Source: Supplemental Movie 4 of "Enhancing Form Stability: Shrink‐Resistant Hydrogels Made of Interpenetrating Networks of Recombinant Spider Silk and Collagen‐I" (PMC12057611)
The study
The authors mix a recombinant spider silk protein, eADF4(C16)-RGD, with rat tail collagen-I to make composite hydrogels, embed fibroblasts, myoblasts or heart muscle cells derived from human induced pluripotent stem cells (hiPSC-cardiomyocytes) in them, and test how the gels and the cells behave.

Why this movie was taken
It is part of the examination of calcium handling in engineered cardiac tissue. The tissue is a small gel drop, made from 25 µL with 25 million hiPSC-cardiomyocytes per mL in 10 mg/mL silk and 1.6 mg/mL collagen-I. The label reads "collagen-silk (day 25)". Cells were loaded with Fluo-4, a dye that is brighter when intracellular calcium is higher, and filmed live with a 4x objective and a GFP filter. False colour runs from purple/blue (low signal) to red (high signal). No drug treatment is mentioned for this movie. Single panel. The printed clock runs from 00:00 to 00:20, apparently minutes:seconds, so about 20 s. No scale bar is visible in the frames supplied.

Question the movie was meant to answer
Does the calcium signal change over time in the tissue, and if so, where, and how does its timing compare between regions?

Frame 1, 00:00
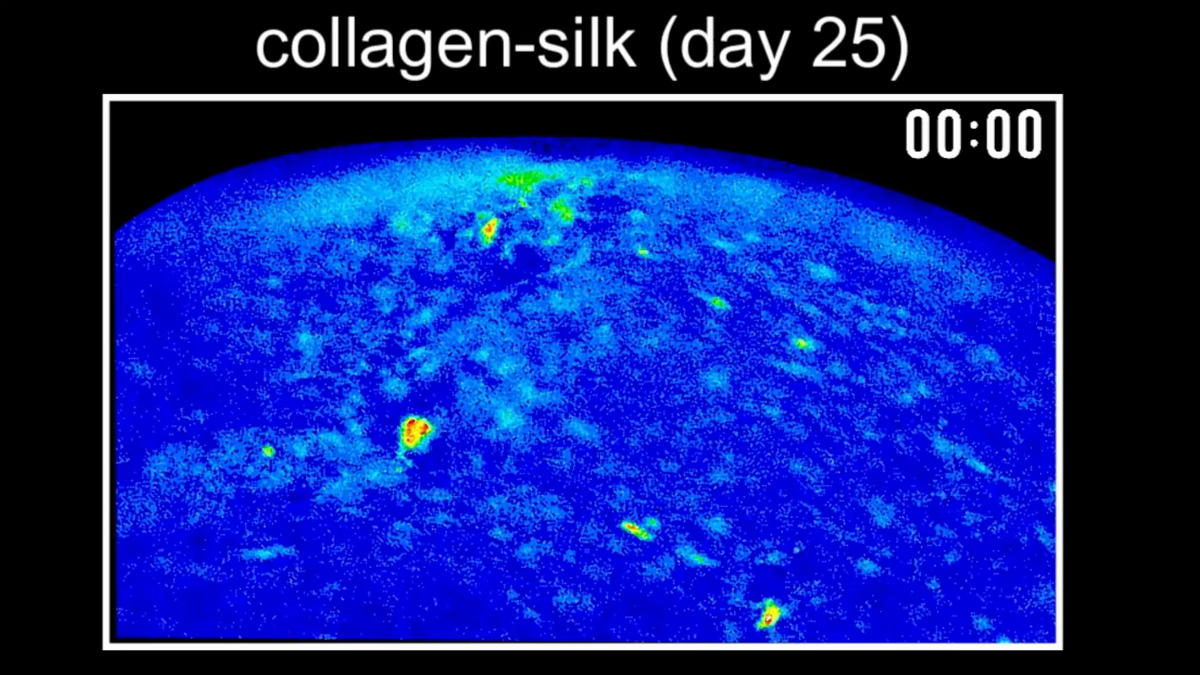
The tissue is a drop of collagen-silk gel in which hiPSC-cardiomyocytes have lived for 25 days, long enough to spread and perhaps couple to one another. In a working cardiomyocyte, an action potential opens L-type calcium channels, and the entering calcium releases more from the sarcoplasmic reticulum through ryanodine receptors. Calcium then binds troponin and triggers contraction, until SERCA and the sodium-calcium exchanger clear it. hiPSC-cardiomyocytes often fire spontaneously, and gap junctions can pass the excitation from cell to cell. Fluo-4 follows this cycle, so 20 s of filming tests whether cells cycle calcium, and whether regions rise together, in sequence or independently.

Most of the tissue now gives low Fluo-4 signal, as expected between beats, although one frame cannot establish rest. A moderately brighter band runs just inside the drop's curved margin, probably because more cells or dye lie there, or because calcium there is higher. A few isolated cells or small clusters are far brighter than their neighbours; they could be firing, calcium-overloaded and dying, or simply heavily loaded with dye. Many weaker foci are elongated and share an orientation along one flank, which suggests that cells have spread and partly aligned within the gel. Only changes over time can separate calcium activity from uneven cell density and dye loading.

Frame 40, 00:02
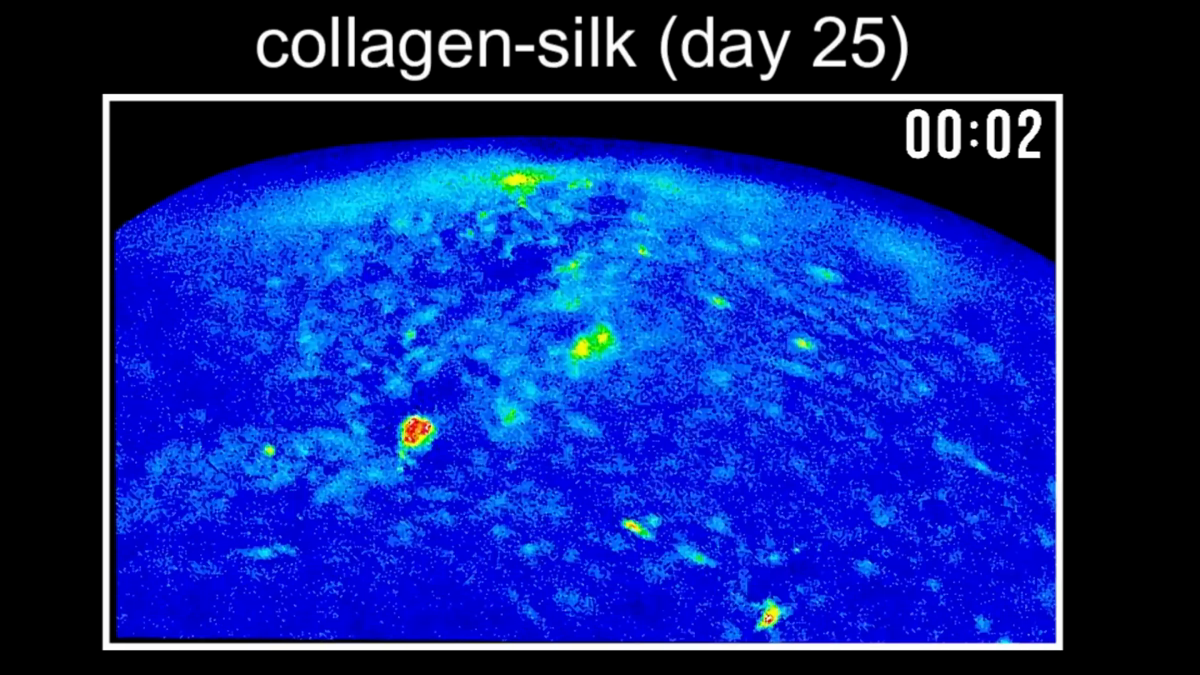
Groups of cardiomyocytes are cycling calcium, but at different times. The large bright cluster deep in the tissue loses Fluo-4 signal over about a second, then regains it within about a quarter of a second. Fast rise and slower decline fit calcium release followed by clearance through SERCA and the exchanger, and recovery argues against this cluster being overloaded or dying.

While it is low, a thin chain of cells next to it lights up and fades. A small group just inside the margin, on the chain's side and bright at the start, has also dimmed and stays low. By 00:02 a wider beat begins: the cluster at the margin and the marginal band beside the aligned flank brighten first, and a central pair flares about a tenth of a second later. Excitation may be entering from the margin and spreading inward, perhaps through gap junctions.

This staggered timing suggests several local pacemakers with incomplete coupling, although slow or blocked conduction could also produce it. Several other bright foci barely change, so they more likely reflect heavy dye loading or sustained high calcium than beating.

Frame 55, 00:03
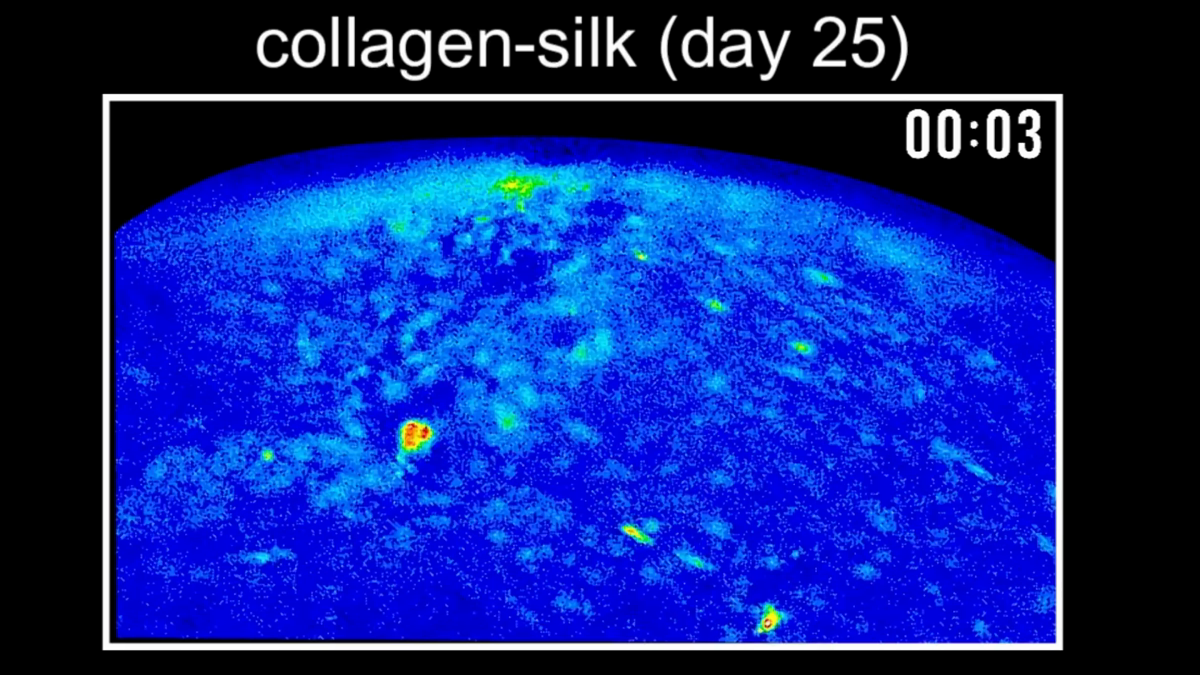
The central pair of cardiomyocytes completes its calcium transient: Fluo-4 peaks, then falls most of the way to the level of surrounding cells within about half a second. Such a drop points to calcium release ending while SERCA returns calcium to the sarcoplasmic reticulum and the exchanger exports the rest. Cells lying between the pair and the margin fade in the same period, so they may belong to one coupled group, although independent cells could coincide.

The large cluster has begun to dim but remains very bright, and the marginal cluster loses only some signal. The marginal band stays raised, with one small focus along it brightening. Regions are therefore still in different phases of the cycle, which favours local, partly coupled activity over one tissue-wide beat.

Many foci in the deeper tissue move toward the margin after the pair's calcium rises, then swing back. Movement that follows the calcium rise, as reported for hiPSC-cardiomyocytes (PMC5754453), suggests that this beat contracts and pulls the gel. The foci settle away from where they began and the drop's outline shifts too, so movement of the whole drop is probably added.

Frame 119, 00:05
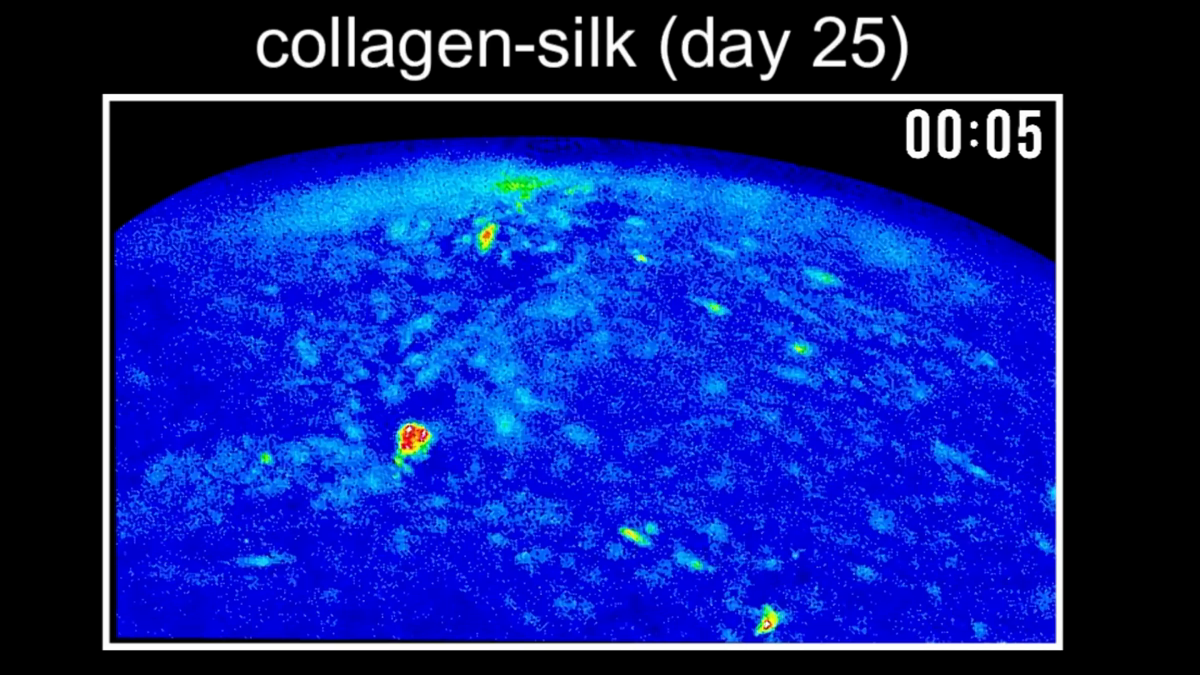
The large deep cluster of cardiomyocytes completes another calcium cycle, so its activity repeats rather than being a single discharge. Its Fluo-4 signal falls over roughly a second to near that of surrounding tissue, stays low for more than a second, then returns to a very high level within about a quarter of a second. The interval between its two discharges is three seconds. Repetition supports spontaneous pacing within the cluster or regular excitation from connected cells, with clearance again slower than release.

During its low phase, a small group just inside the margin, on the aligned flank's side, flares and fades. The neighbouring group on the chain's side then rises, at almost the same moment as the deep cluster recovers and just over a second after the flank-side group. That order could reflect delayed coupling between the two marginal groups, but no continuous wave links them, so independent pacemakers remain plausible. The central pair does not fire again here.

The bright elongated cells along the aligned flank scarcely change. Most of the tissue stays steady while these few sites cycle at different times.

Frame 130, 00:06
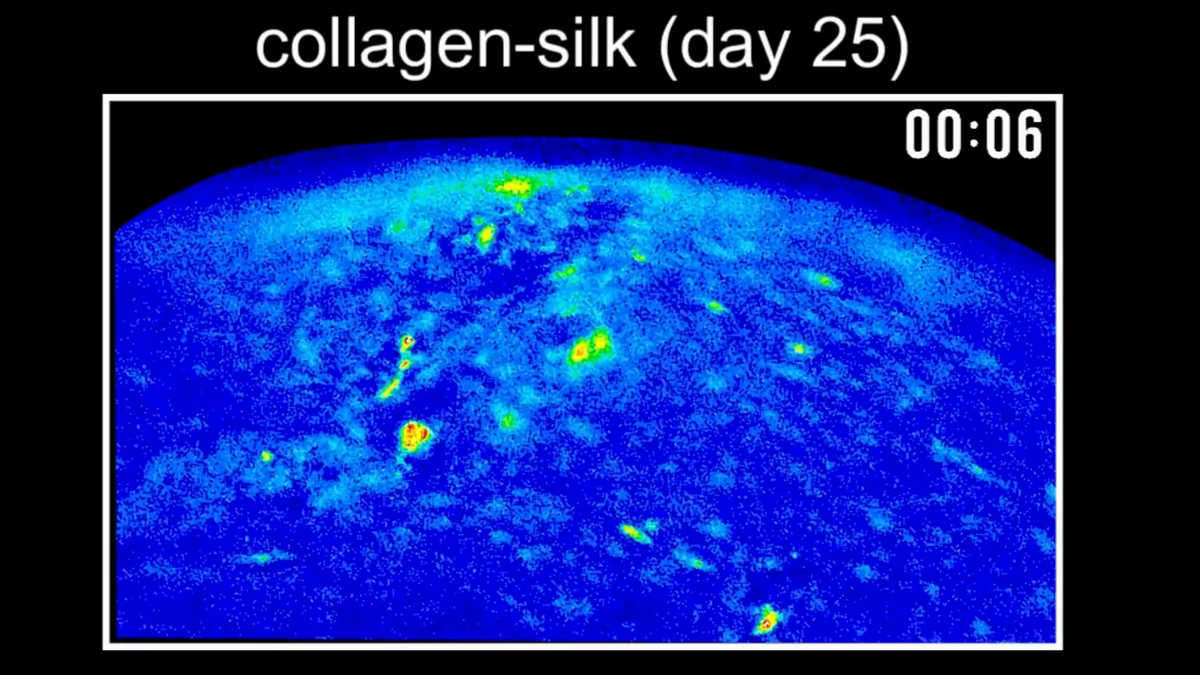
The central pair of cardiomyocytes fires a second calcium transient, three and a half seconds after its first, and a wide group fires with it. The cluster at the margin brightens first, the end of the marginal band beside the aligned flank follows, and the pair rises nearly 0.2 seconds after the cluster. Cells strung between the pair and the margin, and a focus on the pair's deeper side, rise with the pair. The same order at 00:02 strengthens the case for excitation that starts near the margin and reaches the centre through gap junctions. Out-of-focus light could broaden the group's apparent extent, but would not make the margin rise early.

The thin chain beside the deep cluster also repeats, starting just before the pair. The chain preceded the pair last time too, but by more than a second, and had faded before the pair flared; now their transients overlap. That variable delay fits separate pacemakers or unreliable conduction better than a fixed pathway. The chain is not tied to the deep cluster's low phase either, because this time the cluster is still high and only beginning to dim.

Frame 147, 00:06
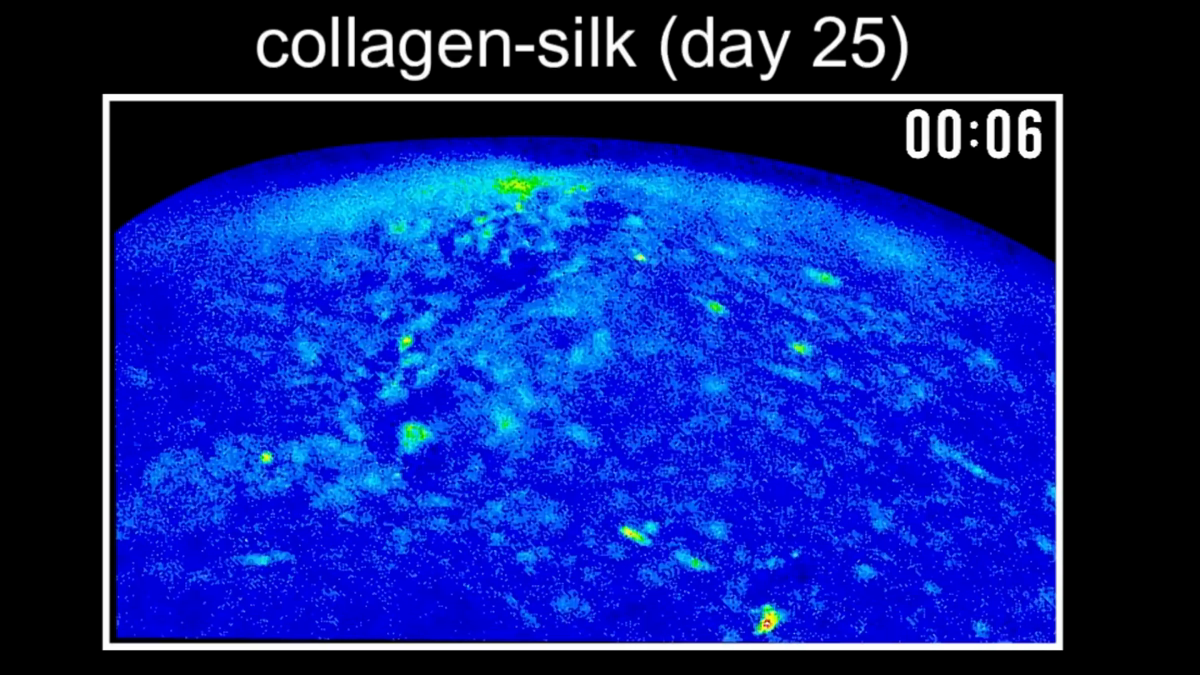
Several groups of cardiomyocytes are clearing calcium at once, leaving much of the central tissue quiet. The overlap is not one shared beat, because the deep cluster and the chain-side group inside the margin began their transients well before the pair did. The central pair holds its Fluo-4 peak briefly, then drops nearly to background within about half a second. That fits release ending while SERCA and the exchanger remove calcium.

As the pair's calcium passes its peak, foci in the deeper tissue are pulled toward the margin by about half a percent of the field's width, then slide back as it clears. This repeats the movement seen after the 00:02 beat and, because the foci return, fits contraction and relaxation better than drift.

Cells between the pair and the margin fade with it, further supporting local coupling, but the focus on its deeper side fades slightly later. In the thin chain the cell nearest the margin outlasts the others by nearly half a second. Cells that fire together therefore need not recover together, probably because action potential duration or calcium clearance differs between them. The cluster at the margin keeps a long tail, and the steady bright foci deeper in the tissue still show no cycling.

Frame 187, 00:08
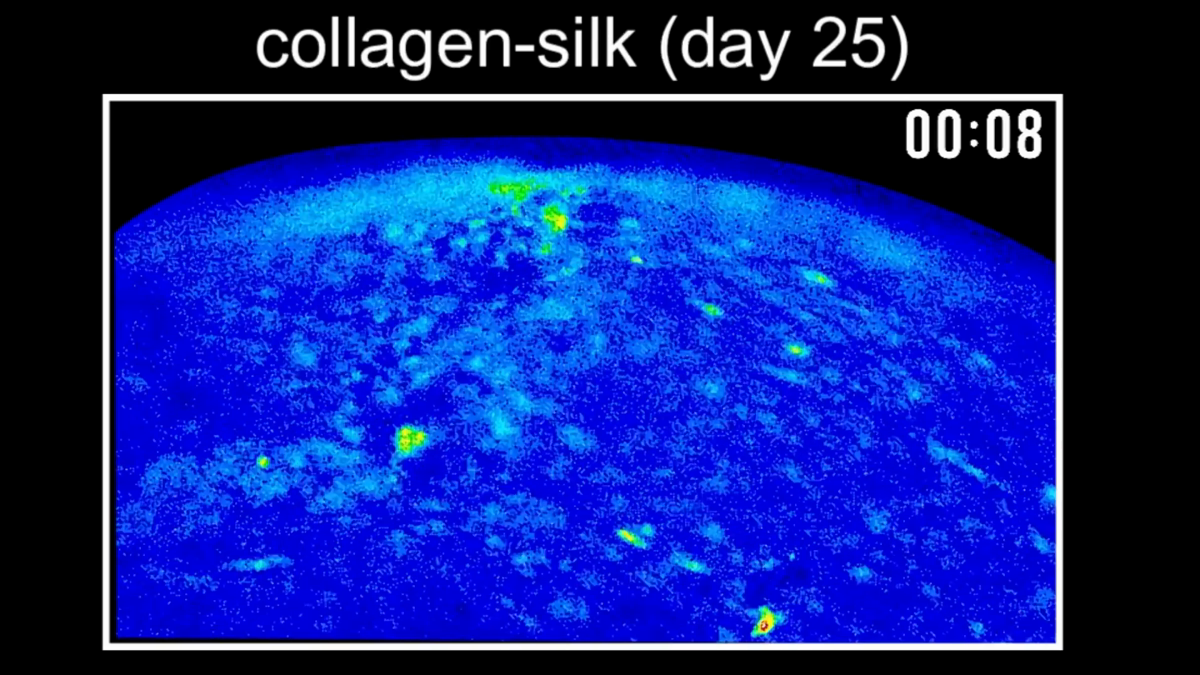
The deep cluster of cardiomyocytes fires a third time, from near-background Fluo-4 to a very high level within about a fifth of a second. It stays high for roughly half a second, then falls only partway by 00:08. This repeats the sharp release and slower clearance seen earlier, and returns two seconds after its last discharge, rather than three, while the central pair stays silent. The cluster therefore probably has its own, somewhat irregular pacemaker.

As the cluster begins to decline, the flank-side group just inside the margin starts to rise, about four seconds after its previous flare. The cells between them show no travelling rise, so this delay is probably independent timing rather than conduction, although weak, slow coupling remains possible. The last bright cell of the thin chain also finishes clearing its calcium.

Near the end the foci throughout the tissue step sideways and away from the margin and stay there, and the outline moves with them. This follows no beat of the margin and centre and does not reverse, so it is more likely a shift of the drop or stage than a contraction.

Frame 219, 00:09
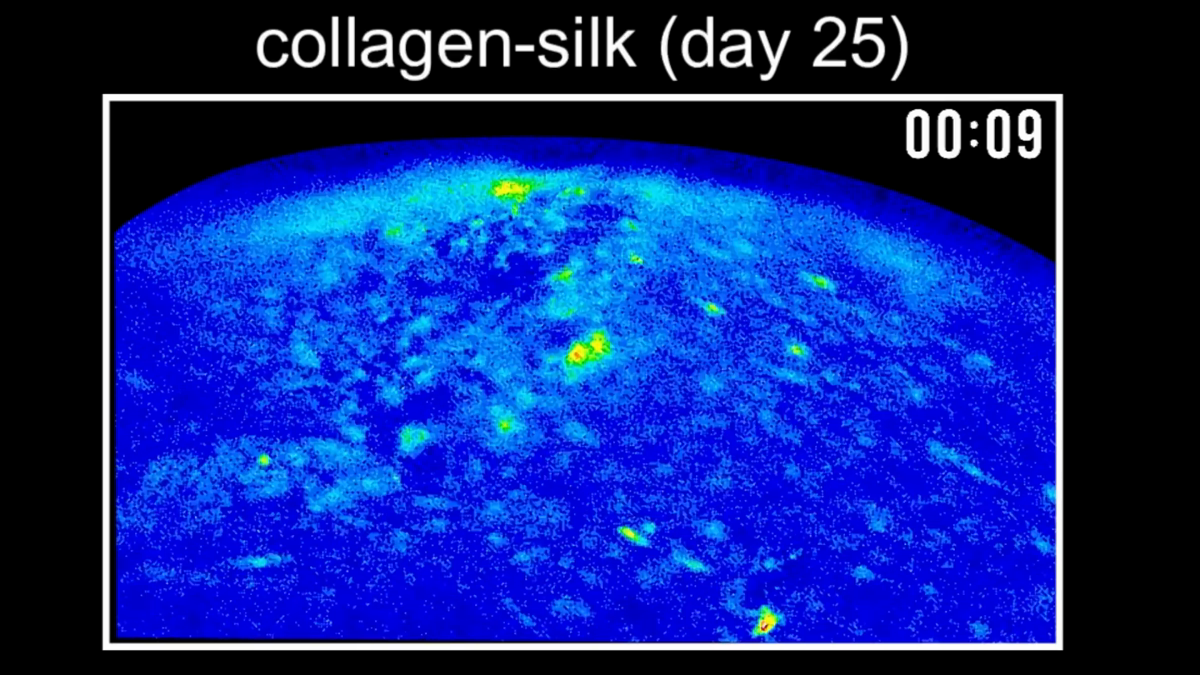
The central pair of cardiomyocytes fires a third time, three and a half seconds after its second transient, so the group has a fairly regular rhythm. The cluster at the margin again leads, brightening nearly 0.2 seconds before the pair, followed by the marginal band beside the aligned flank. The pair's Fluo-4 then jumps from background to high within about a quarter of a second, the speed expected of ryanodine-receptor release. Cells between the pair and the margin, and the focus on its deeper side, light up with the pair. The tissue at the opposite flank brightens too. This repeated order strongly favours one coupled group that the margin excites before the centre, rather than independent cells coinciding.

Before that, the flank-side group inside the margin stays high for about half a second, then clears. It takes no part in the wider beat despite lying between the margin and the centre, so coupling is patchy.

The deep cluster finishes clearing without refiring, and no flare of the thin chain precedes the pair, weakening any case that the chain drives it.

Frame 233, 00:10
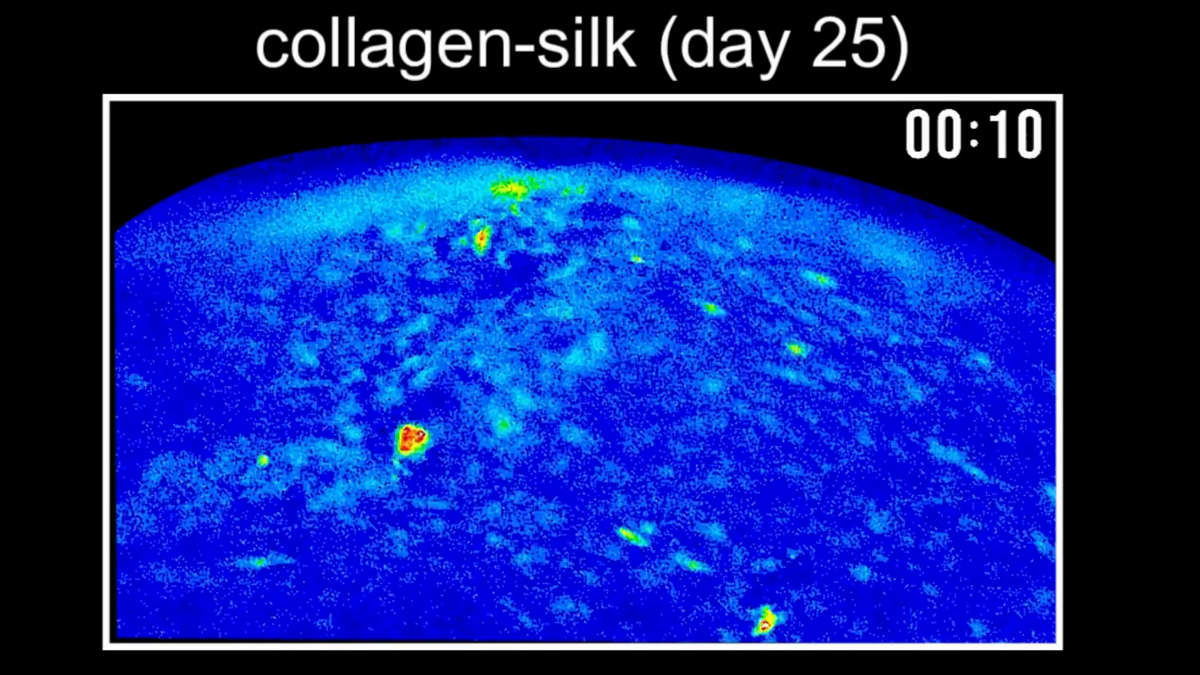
The deep cluster and the chain-side group just inside the margin both fire as the central pair recovers, so the tissue is still driven by several local rhythms. The chain-side group starts about a tenth of a second before the deep cluster, which then leaps from near-background Fluo-4 to a very high level almost entirely between two successive images, 0.14 seconds apart. The group last fired nearly five seconds ago and the cluster three, with another discharge of the cluster in between. They also rose together at 00:05, so weak coupling is possible, but the cluster does not need the group in order to fire.

Meanwhile the shared beat's contraction shows: foci in the deeper tissue are drawn toward the margin, furthest about 0.4 seconds after the pair's calcium rise, and begin to return before the interval ends.

The pair's two cells fall within less than a tenth of a second of each other, and cells toward the margin fade alongside, supporting their coupling. The aligned flank's bright elongated cells remain steady through all of this.

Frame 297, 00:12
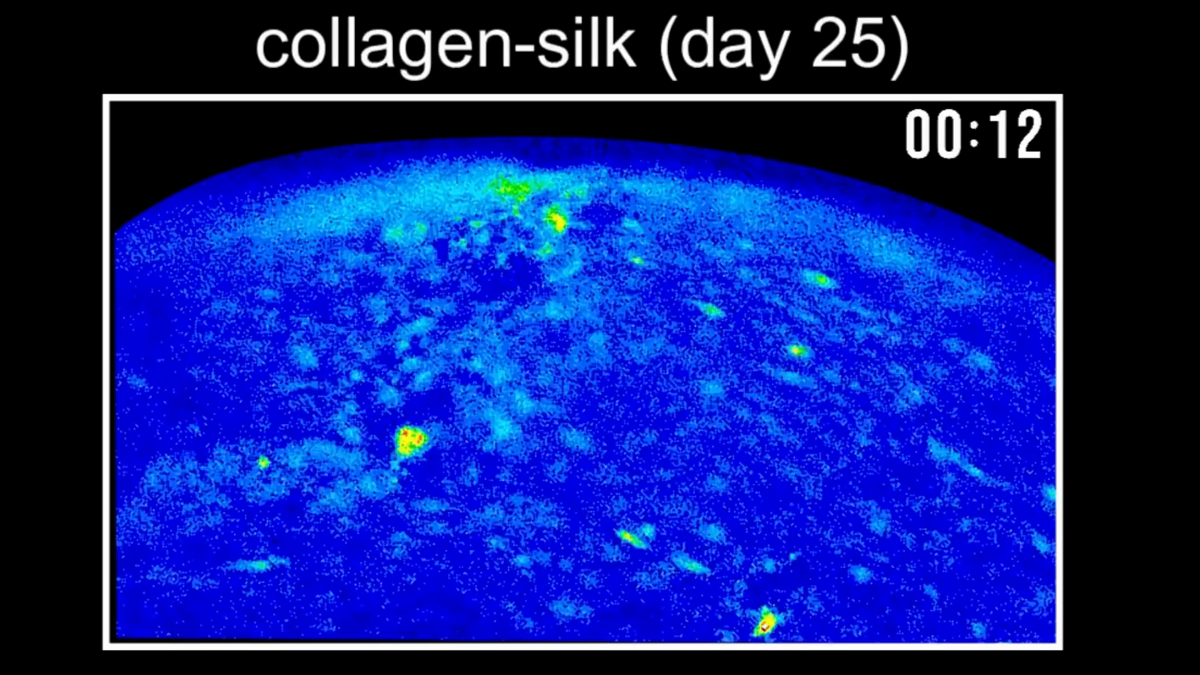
The deep cluster of cardiomyocytes clears its calcium and fires again, 1.6 seconds after its previous discharge and the shortest interval so far. Fluo-4 holds high, drops sharply but not fully to background, leaps back within about a quarter of a second, then begins falling by 00:12. Firing before clearance is complete probably leaves little diastolic rest between these beats. Its intervals now range from 1.6 to three seconds, so its pacing is irregular.

The thin chain also fires, roughly five seconds after its last flare, and its cell nearest the margin again recovers last. The central pair stays silent for more than two seconds afterwards, which argues further against the chain driving it.

The chain-side group inside the margin fades to background before the flank-side group lights up. The flank-side group repeats about every four seconds, the chain-side group nearly every five, so their spacing changes each cycle: the chain-side group followed by just over a second at 00:05 but by two seconds at 00:10. Such drift fits separate pacemakers better than conduction across a few cells. The flank's bright cells stay steady.

